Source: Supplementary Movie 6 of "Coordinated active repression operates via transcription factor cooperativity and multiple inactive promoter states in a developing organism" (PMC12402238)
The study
The authors film transcription live in early Drosophila embryos to learn how the Snail (Sna) protein, a transcriptional repressor, affects the activity of its target genes, including snail itself, before gastrulation.

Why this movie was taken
It is one of a set of four reporter movies comparing versions of the snail distal enhancer with different numbers of Sna binding sites. Here (label snaDistalMut>24xMS2-y) 8 of the 9 sites are mutated. The enhancer and snail promoter drive a yellow reporter carrying 24 MS2 loops. Red: His2Av-mRFP, histone in nuclei and chromosomes. Green: MCP-GFP, which binds the MS2 RNA; bright nuclear spots are sites of active transcription. Single panel, ventral region centred within 25 µm of the presumptive ventral midline. The movie covers nuclear cycle 14, beginning at mitosis. Stacks of 30 planes, 0.5 µm apart, every 3.86 s; printed clock 00:00 to 57:07 (min:s). Display probably a projection (not stated); no scale bar.

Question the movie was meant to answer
When, where and how strongly is this mutated reporter transcribed over time in individual nuclei?

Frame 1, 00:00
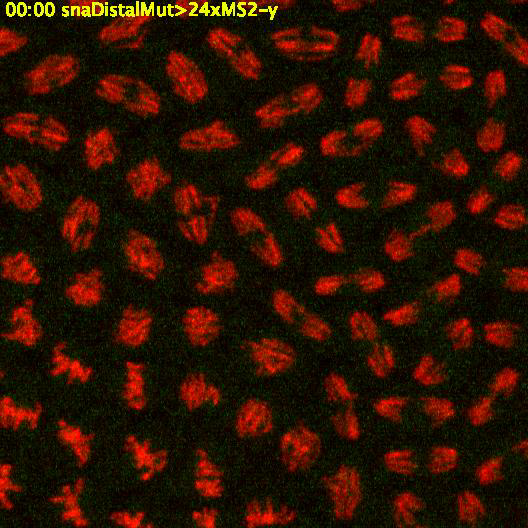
The system is the ventral blastoderm of an early fly embryo, where nuclei divide in near synchrony in a shared cytoplasm just beneath the surface. From other work, Dorsal and Twist activate snail here, and Snail protein represses other fates in the future mesoderm; it can also bind its own enhancers. This reporter's distal enhancer has lost eight of nine Snail sites, so its activators should still act while direct feedback by Snail through this enhancer is weakened. As polymerases transcribe the MS2 loops, MCP-GFP gathers on the nascent RNA, so a spot's brightness tracks the polymerases engaged at that locus in that nucleus.

The nuclei are now finishing the division that leads into cycle 14. His2Av marks condensed chromosomes at graded stages: compact, ragged metaphase-like figures on one side of the field, separating anaphase sets through the middle, and well-parted sister sets on the other. This ordering fits a mitotic wave, which in other studies reflects Cdk1 activity spreading through the cytoplasm. One anaphase pair has a strand of chromatin strung out beside it, possibly a lagging arm. MCP-GFP is only diffuse, with no distinct spots, as expected when condensed mitotic chromosomes are transcriptionally silent. This gives each daughter nucleus a nearly clean starting point for reporter activation.

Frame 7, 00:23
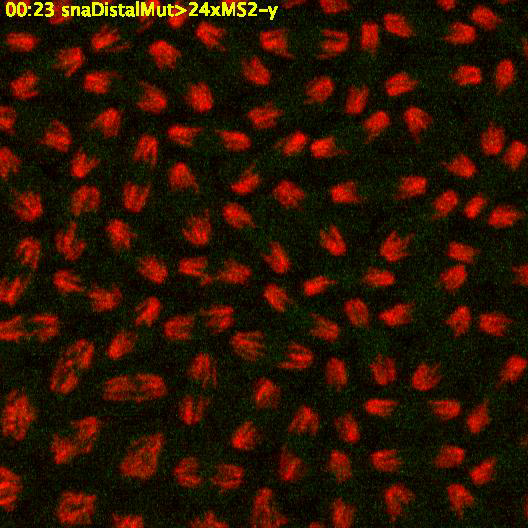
The anaphase wave has now crossed nearly all of the field, reaching the nuclei that were last in metaphase. Those nuclei, ragged plates 23 seconds ago, are opening into early anaphase ovals, while most others have become well-parted sister sets. The steady order of the front fits local APC/C activation. In other systems, APC/C triggers securin and cyclin B destruction, freeing separase to cut cohesin.

Individual nuclei go from barely split to separated sets in roughly 15 seconds. Their chromosomes form V- or brush-shaped sets with arms trailing toward the sister, as expected when kinetochores are pulled poleward and the arms drag behind. The pair with the stray strand has parted without a lasting bridge, which supports a long or late-separating arm rather than a failed segregation.

MCP-GFP remains diffuse, with no convincing spots. Even the most advanced daughters are still condensed, so the reporter is probably still silent, and daughters on the leading side will enter cycle 14 interphase slightly earlier.

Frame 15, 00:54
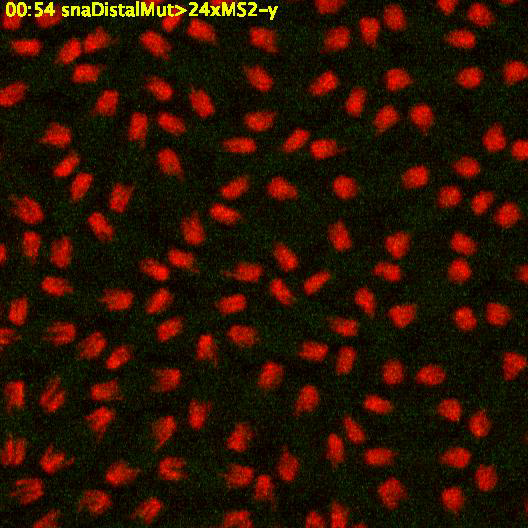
The whole field has now finished segregating its chromosomes, and the daughters are passing from late anaphase into telophase. The last pairs, still early-anaphase ovals at 00:23, had fully parted by about 00:46. One of them kept a thin chromatin thread between its sisters until about 00:38, then lost it, so this was probably a long arm clearing late and not a lasting bridge.

On the leading side, the trailing arms have drawn in and His2Av marks smooth, compact, rounded bodies, while the latest daughters still have V-shaped, open-armed sets. The wave's timing offset therefore persists into mitotic exit. In other cells, falling Cdk1 activity and rising phosphatase activity let chromosomes gather into one mass, with BAF crosslinking their surface as the nuclear envelope re-forms; that is probably beginning here, though no envelope marker shows it.

The nuclei have not yet visibly swelled or decondensed, and MCP-GFP remains diffuse without convincing spots, so no reporter transcription is detectable yet.

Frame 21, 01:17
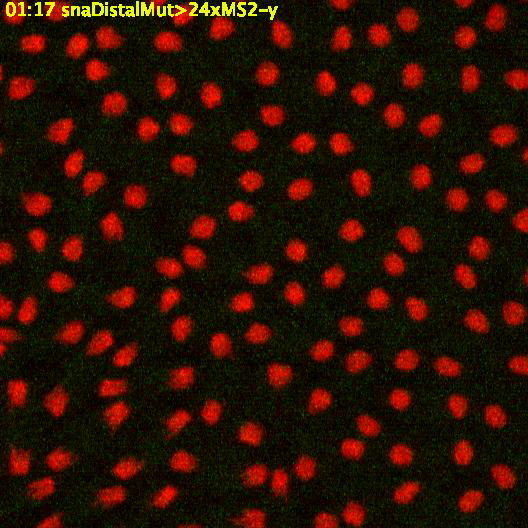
The daughter nuclei are now moving through telophase, with each chromosome set gathering into a single compact mass. Across most of the field, the trailing arms have been drawn in and His2Av marks smooth, rounded bodies. The last daughters to segregate have closed their open V shapes but keep frayed edges, so they still lag behind the leading side. One centrally placed daughter had a long arm at 00:54 that has shortened to a small point, consistent with arms being pulled in or compacted as the set becomes one mass. The nuclear envelope is probably re-forming around these masses, although it is unlabelled.

The nuclei also drift together toward the side that divided first, by a little under half a nuclear diameter and by similar distances on the leading and late sides, only slightly farther in the middle. Collective nuclear movement after anaphase is known from other fly embryos, where nuclei lie in an elastic cytoskeleton (PMC3813724), but so uniform a shift could equally be movement of the whole embryo.

The masses have not clearly swelled, and MCP-GFP shows no convincing spots, so the reporter remains undetectable.

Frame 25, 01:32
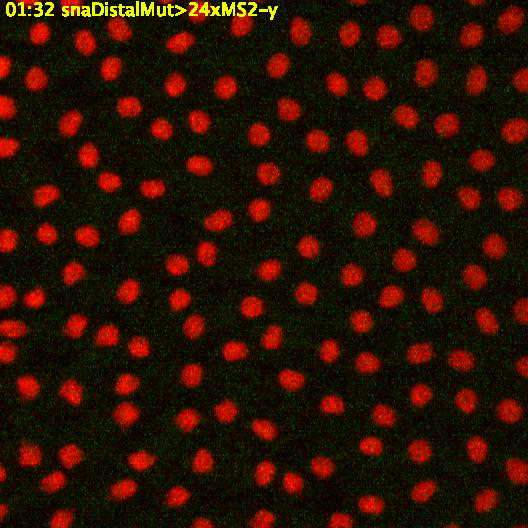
The earliest daughter nuclei are now starting to swell and decondense, the first visible step from telophase into cycle 14 interphase. On the leading side, His2Av now marks slightly larger, dimmer, more finely mottled bodies. This fits the same chromatin spreading through a growing volume, and the increase in size argues against bleaching alone. In other cells, the re-formed nuclear envelope imports proteins as chromatin relaxes, and both enlarge the nucleus; import is probably under way here too.

On the late side, the daughters have lost nearly all their frayed arms and rounded up, but they stay compact and bright. The original wave has thus become a gradient in nuclear re-formation, so leading nuclei should regain transcriptional competence first.

The nuclei keep drifting together toward the leading side, so flow or whole-embryo movement has not ended. MCP-GFP shows only fine graininess, with no persistent spots, so the reporter is still undetectable.

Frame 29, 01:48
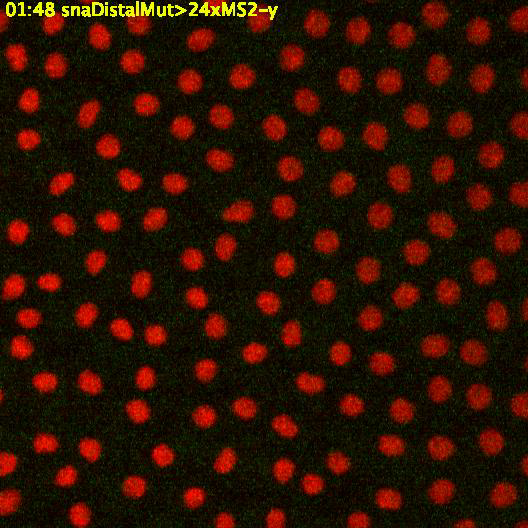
Nuclear re-formation is spreading across the field, with swelling and decondensation now reaching the middle and just starting in the more advanced nuclei of the late side. His2Av marks large, rounded, dimmer bodies on the leading side and intermediate ones in the centre. The latest daughters remain small and bright, but have lost their last frayed edges. Nuclei of the same generation thus pass through the same sequence with a delay, as expected if each locally exits mitosis behind the original wave.

The collective drift is becoming uneven: late-side and central nuclei have sped up and now move about a third farther toward the leading side than the leading nuclei, which roughly keep their earlier pace. The layer is therefore starting to compress along that axis, which makes cytoplasmic flow or cytoskeletal stress trailing the wave more likely than rigid movement of the embryo alone.

MCP-GFP forms no persistent spots. Leading nuclei show a little fine graininess, perhaps early import of the protein, but it is too close to noise to separate from background. The reporter remains undetectable, although leading nuclei should regain competence first.

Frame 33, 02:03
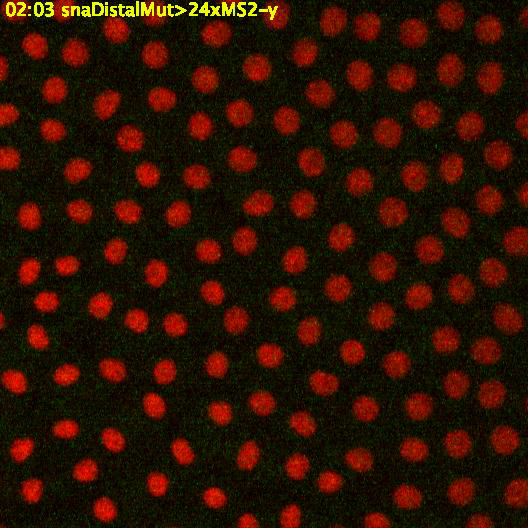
Nuclear re-formation has now reached most of the late side, where nuclei are beginning to enlarge. His2Av signal there is a little dimmer and more mottled, as expected if chromatin is loosening in a growing volume. The nuclei farthest behind, in one corner of the late side, stay small and bright, so the delay runs obliquely across the field. Leading nuclei are the largest and dimmest and are still swelling at least as fast, about 8% wider in 15 seconds against about 6% on the late side. The size difference is therefore at its widest so far, as expected when one growth programme simply starts later behind the wave.

One central nucleus lost its tapered point and became a smooth oval. It is probably the daughter with the late-retracting arm, in which case that arm was folded in without leaving a visible fragment.

Late and central nuclei still drift toward the leading side faster than the nuclei there, so the layer is compressing along that axis. This again favours cytoplasmic flow over rigid movement.

MCP-GFP graininess is slightly clearer within leading nuclei, perhaps from nuclear import, but no persistent spot shows reporter transcription.

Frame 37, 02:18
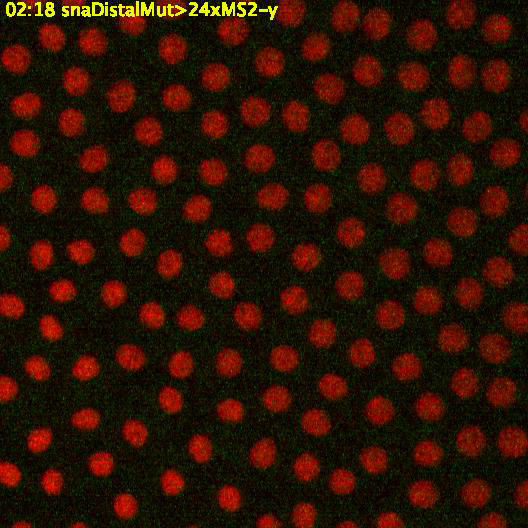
The lagging corner of the late side has now begun nuclear re-formation, so swelling and decondensation are under way across essentially the whole field. The last small, bright bodies have grown slightly and their His2Av signal is softening and mottling, though many are still oval. Leading nuclei are already round and dim, yet they are still growing: both sides widen by roughly 8% in this interval, and the corner slightly less. The oblique gradient in size and chromatin compaction therefore persists and is not yet closing. This fits each nucleus filling by import through its new envelope on the same schedule, offset by when it left mitosis, although neither import nor the envelope is directly visible.

Late-side nuclei still travel about twice as far toward the leading side as the nuclei there, bringing new neighbours into the field behind them. The layer is thus still being compressed, probably by cytoplasmic flow relaxing after mitosis.

MCP-GFP graininess is a little more evident in leading nuclei, consistent with import, but dimmer His2Av would also unmask it. No speck persists at one locus, so reporter transcription is not yet detectable.

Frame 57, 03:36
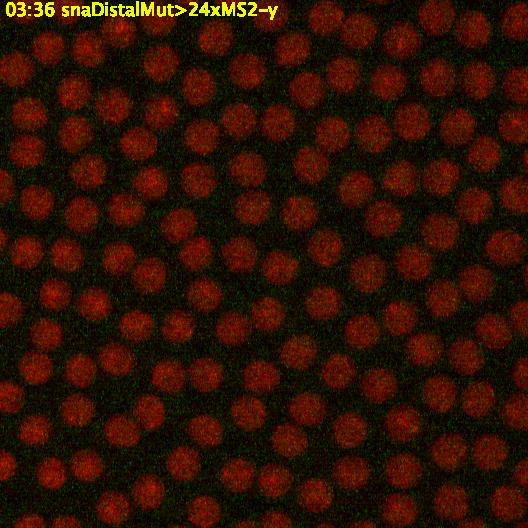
The nuclei have now nearly finished their fast post-mitotic swelling, and the late side is catching up for the first time. Its small, oval bodies have become round and roughly a third wider, while leading nuclei widened by about a sixth, so the size gradient that followed the mitotic wave has roughly halved. The lagging corner is still the smallest. His2Av is dimmer and evenly mottled throughout; the total signal per nucleus has not fallen, so the dimming is the same chromatin spread through a larger volume and not bleaching.

The collective drift has also reversed. Late-side nuclei kept moving toward the leading side until about 02:50, paused, then moved back, while leading nuclei returned farther overall. The layer therefore remains compressed, and some neighbours nearly touch. In other embryos, nuclei embedded in an elastic cytoskeleton likewise shift after anaphase and then relax back (PMC3813724), so elastic recoil is probable here, though whole-embryo movement could add to it.

MCP-GFP graininess is now visible in most nuclei, but no spot persists. Interphase-like nuclei alone are thus not enough for detectable reporter output; activator loading, promoter firing and build-up of nascent MS2 RNA probably still lie ahead.

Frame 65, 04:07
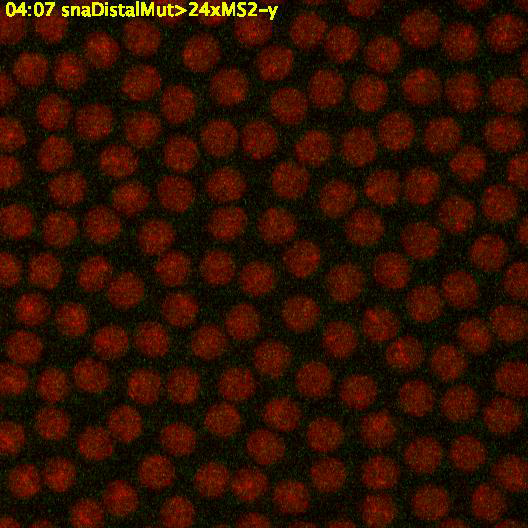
Nuclear growth has slowed to a small finishing step. The last small nuclei on the late side widen slightly and their His2Av signal softens a little more, while leading nuclei barely change, so size now differs little across the field. In these late nuclei His2Av is still brightest in a central patch, probably less-relaxed chromatin or simply the thickest part of a round nucleus.

The nuclear layer keeps moving back toward the late side, at a roughly steady pace and by more than half a nuclear diameter in most places. Late-side nuclei now travel slightly farther than leading ones, so the compression along that axis has begun to ease. This fits viscoelastic recoil after mitosis. However, most of the motion is shared and has a slight rotation, so movement of the whole embryo could account for much of it.

MCP-GFP remains a fine haze with no spot that persists at one locus. About four minutes in, the reporter is still undetectable, even in the nuclei that re-formed first, so their head start has not yet produced visible earlier firing.

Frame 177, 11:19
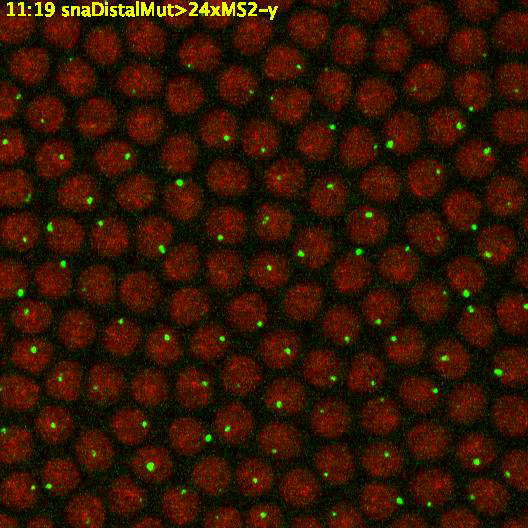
The reporter has switched on, passing from a few scattered nuclei to a large majority within about seven minutes. The first MCP-GFP loci appear between 04:30 and 04:53, and about a dozen are lit by 05:24, on both the leading and late sides. Half the nuclei have started by about 07:10, and nearly nine in ten by 11:19. Start times spread over many minutes and do not track position along the mitotic wave, whose delay across the field was well under a minute. Each nucleus probably fires when its own locus has gathered enough activator and polymerase. Spots also grow brighter as polymerases accumulate on each gene.

Output remains uneven between neighbours. Some loci stay bright for minutes, while one on the late side lit by 06:26, weakened from 09:00 and was nearly gone by 11:19, consistent with bursting. Spots are also fewer and dimmer along one edge of the field, where under a third of nuclei are active, perhaps because Dorsal and Twist are lower there.

Most active nuclei show one locus, probably a single reporter copy. A few spots look paired, possibly replicated sister chromatids. Many sit at the nuclear rim or just beyond the His2Av signal, where projection may exaggerate their offset. The nuclei have meanwhile widened slightly.

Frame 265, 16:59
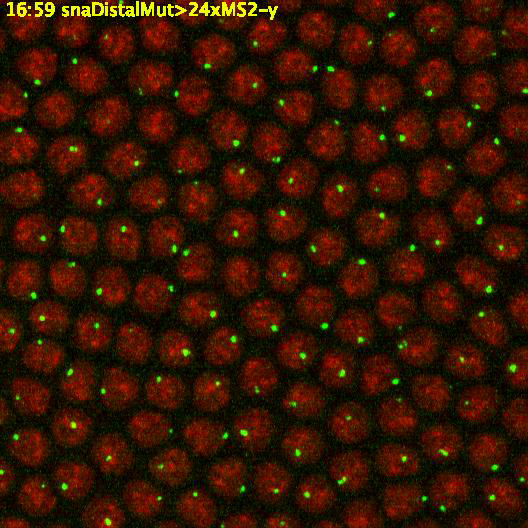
The reporter has moved from recruiting nuclei to near-complete, sustained transcription: almost every nucleus now carries an MCP-GFP spot. Several silent nuclei switched on between 11:19 and 14:09, and most then stayed active. The edge of the field that lagged at 11:19 has largely filled in, so its nuclei were mostly late and not unable to respond. Slower activator build-up there is possible.

Output still fluctuates nucleus by nucleus. One of the brightest early loci fades steadily to a dim spot by 16:59, and another flares near 14:09 and weakens within a minute, as polymerase loading varies. There is no shared decline that would suggest field-wide repression, though this movie alone cannot show what the lost Snail sites did. Spots that briefly split into close pairs, such as one at 15:10, strengthen the case for replicated sister chromatids.

His2Av becomes patchier from about 14:09, and nuclei look less round. Chromatin is probably forming denser domains; heterochromatin matures in cycle 14 in other studies.

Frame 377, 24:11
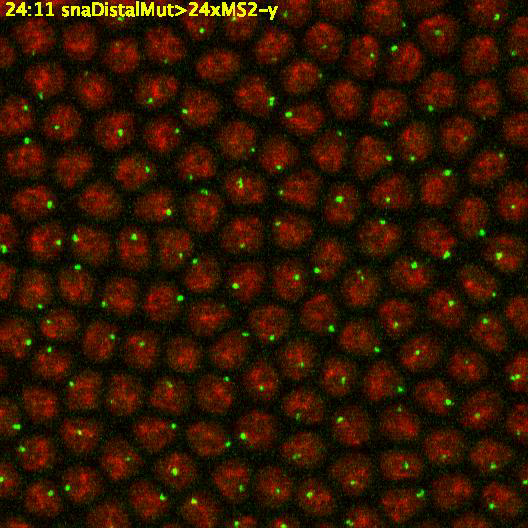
The reporter has shifted from recruitment to turnover: nearly all loci can fire, but individual ones switch on and off while the population stays active. In a small cluster that was still silent at 16:59, one nucleus gained an MCP-GFP spot by 19:18, two neighbours by 20:35 and another by 21:52, so these too were late rather than incapable. Meanwhile two adjacent nuclei lost theirs: one locus weakened from about 20:35 and was gone by 24:11, while the other dimmed, recovered, then disappeared. Fading over minutes fits loading that stops while engaged polymerases run off the gene.

Many spots are somewhat dimmer by 24:11, perhaps from less frequent initiation, although bleaching or focus could contribute. Without coordinated shut-off, there is no sign yet of strong repression. Some spots again split into close pairs, as expected for sister chromatids.

His2Av has become patchier and many nuclei look more angular, consistent with continued chromatin compartmentalisation. Nuclear elongation during cellularisation may contribute, but neither depth nor membranes are visible.

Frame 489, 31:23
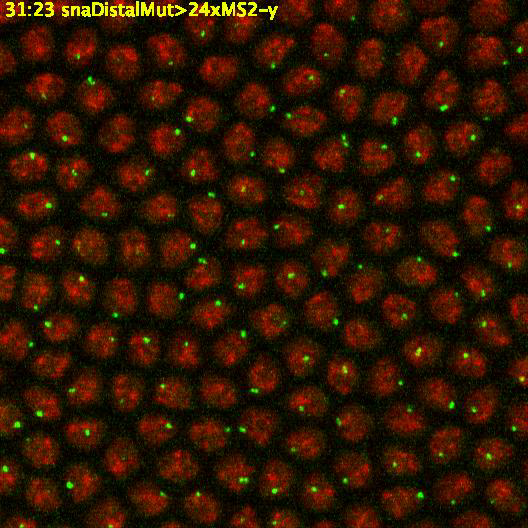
The reporter remains active across the population, and some loci that had fallen silent can fire again. Two adjacent nuclei with no MCP-GFP spot at 24:11, probably the pair that had just lost theirs, regained spots: one faintly from 25:28 and strongly by 27:47, the other from 25:28 with a dip before brightening. Silence there was thus an interval between bursts, not permanent repression. Close by, one bright locus dimmed by 27:47 and was gone by about 30:06, while two others weakened to near background by 31:23, as expected if initiation stops and engaged polymerases run off.

These switches are not synchronised between neighbours, so locus-level events probably dominate over a field-wide repressor. One of the reactivated loci split into a close pair around 30:06, again suggesting sister chromatids.

Nuclei have become somewhat narrower with wider gaps, and His2Av is more concentrated in coarse patches. This fits nuclear elongation along the unseen depth axis during cellularisation, alongside chromatin compartmentalisation.

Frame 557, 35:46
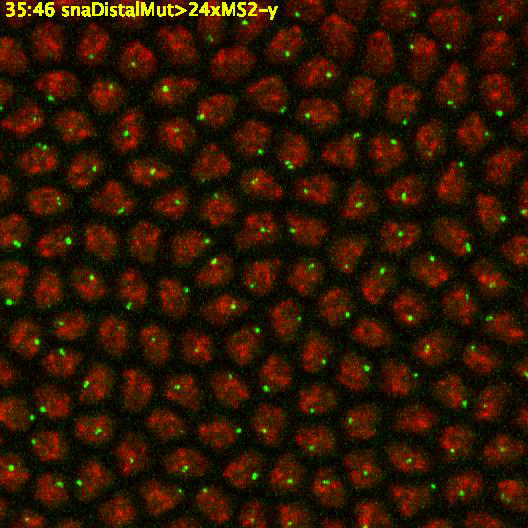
The reporter is still bursting locus by locus, and there is no field-wide shut-off. In one compact neighbourhood, a nucleus whose MCP-GFP spot was near background at 31:23 brightens strongly by 32:56 and stays bright through 35:46, so its polymerase loading has stayed high. A near neighbour does the opposite: its bright spot begins to weaken after 33:34 and has almost vanished about two minutes later. The nucleus beside that one fades a little later. Another nucleus fires only briefly, lit at 32:10 and dark by 34:59.

Polymerases elongate at roughly 2–3 kb per minute in other fly studies, so fading over two minutes probably reflects run-off after initiation stops. Opposite changes in nearby nuclei are hard to explain by a common fall in activators or a uniform rise in Snail repression; stochastic promoter switching fits better.

Several nuclei have become more wedge-shaped, perhaps as the cytoskeleton and ingrowing membranes shape them during cellularisation. The layer shifts only slightly, with no sign yet of ventral furrowing.

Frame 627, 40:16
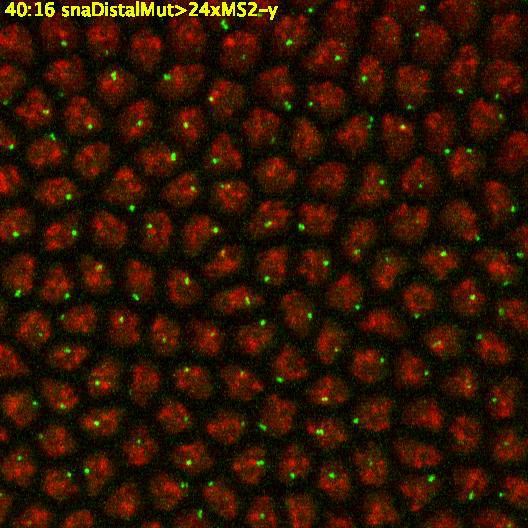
The reporter keeps turning over locus by locus, so the population stays active while its members change. Two neighbouring nuclei go dark in sequence: one loses its MCP-GFP spot between 36:32 and 37:18, and the other, a close pair at 35:46, fades over roughly three minutes and is gone by 38:51. Both are still at or near background at 40:16. Nearby, two loci that were only faint until 38:05 strengthen and are bright by 39:30. These faint spots suggest low-level initiation followed by a burst, not a wholly new activation.

The slow fade fits run-off after loading stops. The faster loss began from a dimmer spot, so fewer polymerases probably remained to clear. Adjacent losses could hint at local repression, but their staggered timing and the nearby gains favour independent promoter switching. The mutated enhancer can thus still sustain firing at this stage, although residual Snail binding cannot be excluded.

The nuclei drift together by a fraction of a diameter without converging on a midline, so furrowing is not yet evident.

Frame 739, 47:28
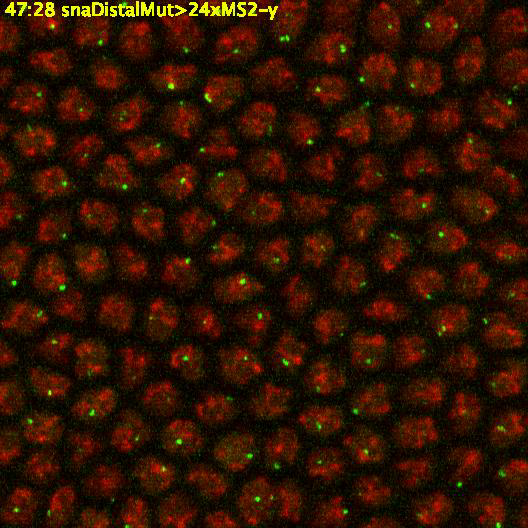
The balance of bursting has shifted toward off, so reporter output across the population is weakening without shutting down together. Spots first dim, from about 42:00, and after about 43:52 more nuclei are left with a faint MCP-GFP spot or none; average output per nucleus falls by roughly a quarter.

In one neighbourhood, a bright locus dims from 43:52 and is near background by 46:19. Another flares at 43:52 and is lost by 46:19, while a third fades gradually. Yet a nucleus directly beside the first stays bright throughout, and a nearby faint locus strengthens by 43:52 and remains strong.

The persistent bright loci argue against bleaching alone. Longer off periods, probably from waning activators or late repression through the remaining Snail site or other sequences, fit better, but this movie cannot separate them.

Nuclei now differ more in apparent size, and some larger ones have a stronger MCP-GFP haze, so they may be starting to sit at different depths. From about 45:40 the layer also begins to move as a sheet: by 47:28 it has narrowed by about 3% along one axis and stretched by about 2% along the other, where earlier intervals showed no such opposed change. This is probably the first pull of gastrulation, with cells converging on the presumptive midline, although no furrow is visible yet.

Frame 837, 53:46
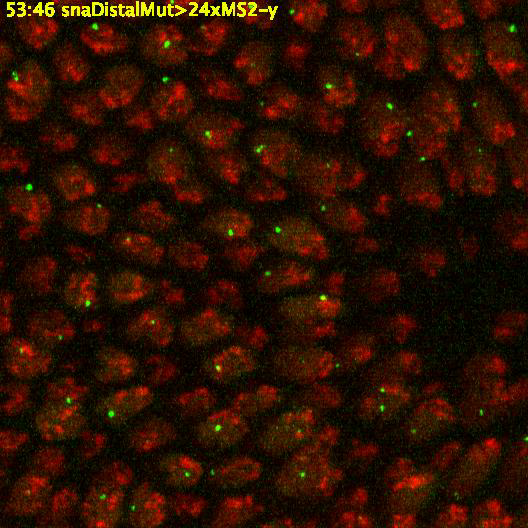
The ventral cells are now changing shape and their nuclei are leaving the surface layer, most likely as the ventral furrow forms. Convergence across the presumptive midline continues, rising from about 2% to nearly 5% per minute. From about 50:41, nuclei at one end of that midline dim and shrink to small patches. By 52:45 this region is nearly empty of His2Av, and the gap then extends along the same axis. Nuclei around it stretch or tilt, many along the apparent midline, as expected when cells constrict mainly across it. In other embryos, apical actomyosin contraction drives this constriction while nuclei move basally; neither myosin nor membranes are labelled here.

Visible reporter output drops sharply, but much of the drop is not transcriptional. About a fifth of the bright MCP-GFP spots vanish together between 49:39 and 49:47, scattered across the field, as the His2Av pattern also changes abruptly. Eight seconds is far too short for run-off, so the imaged depth or the tissue probably jumped and left some loci outside the stack. Other loci fade over a minute or more before and after that step, so real decline may continue. Some stay bright through 53:46, including in nuclei near the gap, so entry into gastrulation does not itself silence the reporter. Small His2Av profiles often lack a spot and may be nuclei only partly within the stack.

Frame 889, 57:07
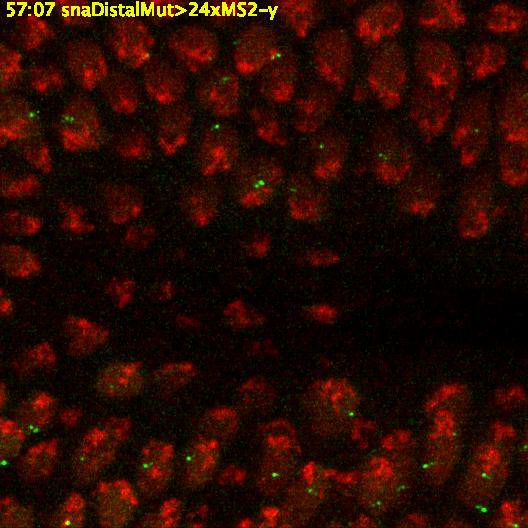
The mesoderm is now folding inward as a ventral furrow, which strengthens the earlier reading of gastrulation. The gap in His2Av runs along nearly the whole midline by 57:07, advancing most quickly after 55:27, and the few nuclei left within it have shrunk to small profiles as they probably sink out of the stack. Cells on both sides draw toward it, closing in across the midline by 6 to 9% per minute, and their nuclei elongate or tilt. Most concentrate His2Av at the end facing the furrow, in mirror image across it. Fly chromosomes usually keep their heterochromatin apical, so these cells are probably leaning their apical ends toward the fold.

Flanking nuclei still transcribe the reporter, though more dimly by 57:07. One locus fades over about two minutes, fitting polymerase run-off. By contrast, about a third of the bright spots disappear at once between 56:36 and 56:44, most of those near the midline but also some on the flanks, while the His2Av pattern jumps. That is far too fast for run-off, so a sudden shift of tissue or imaged depth probably hides them. The late loss of MCP-GFP therefore cannot by itself establish repression.

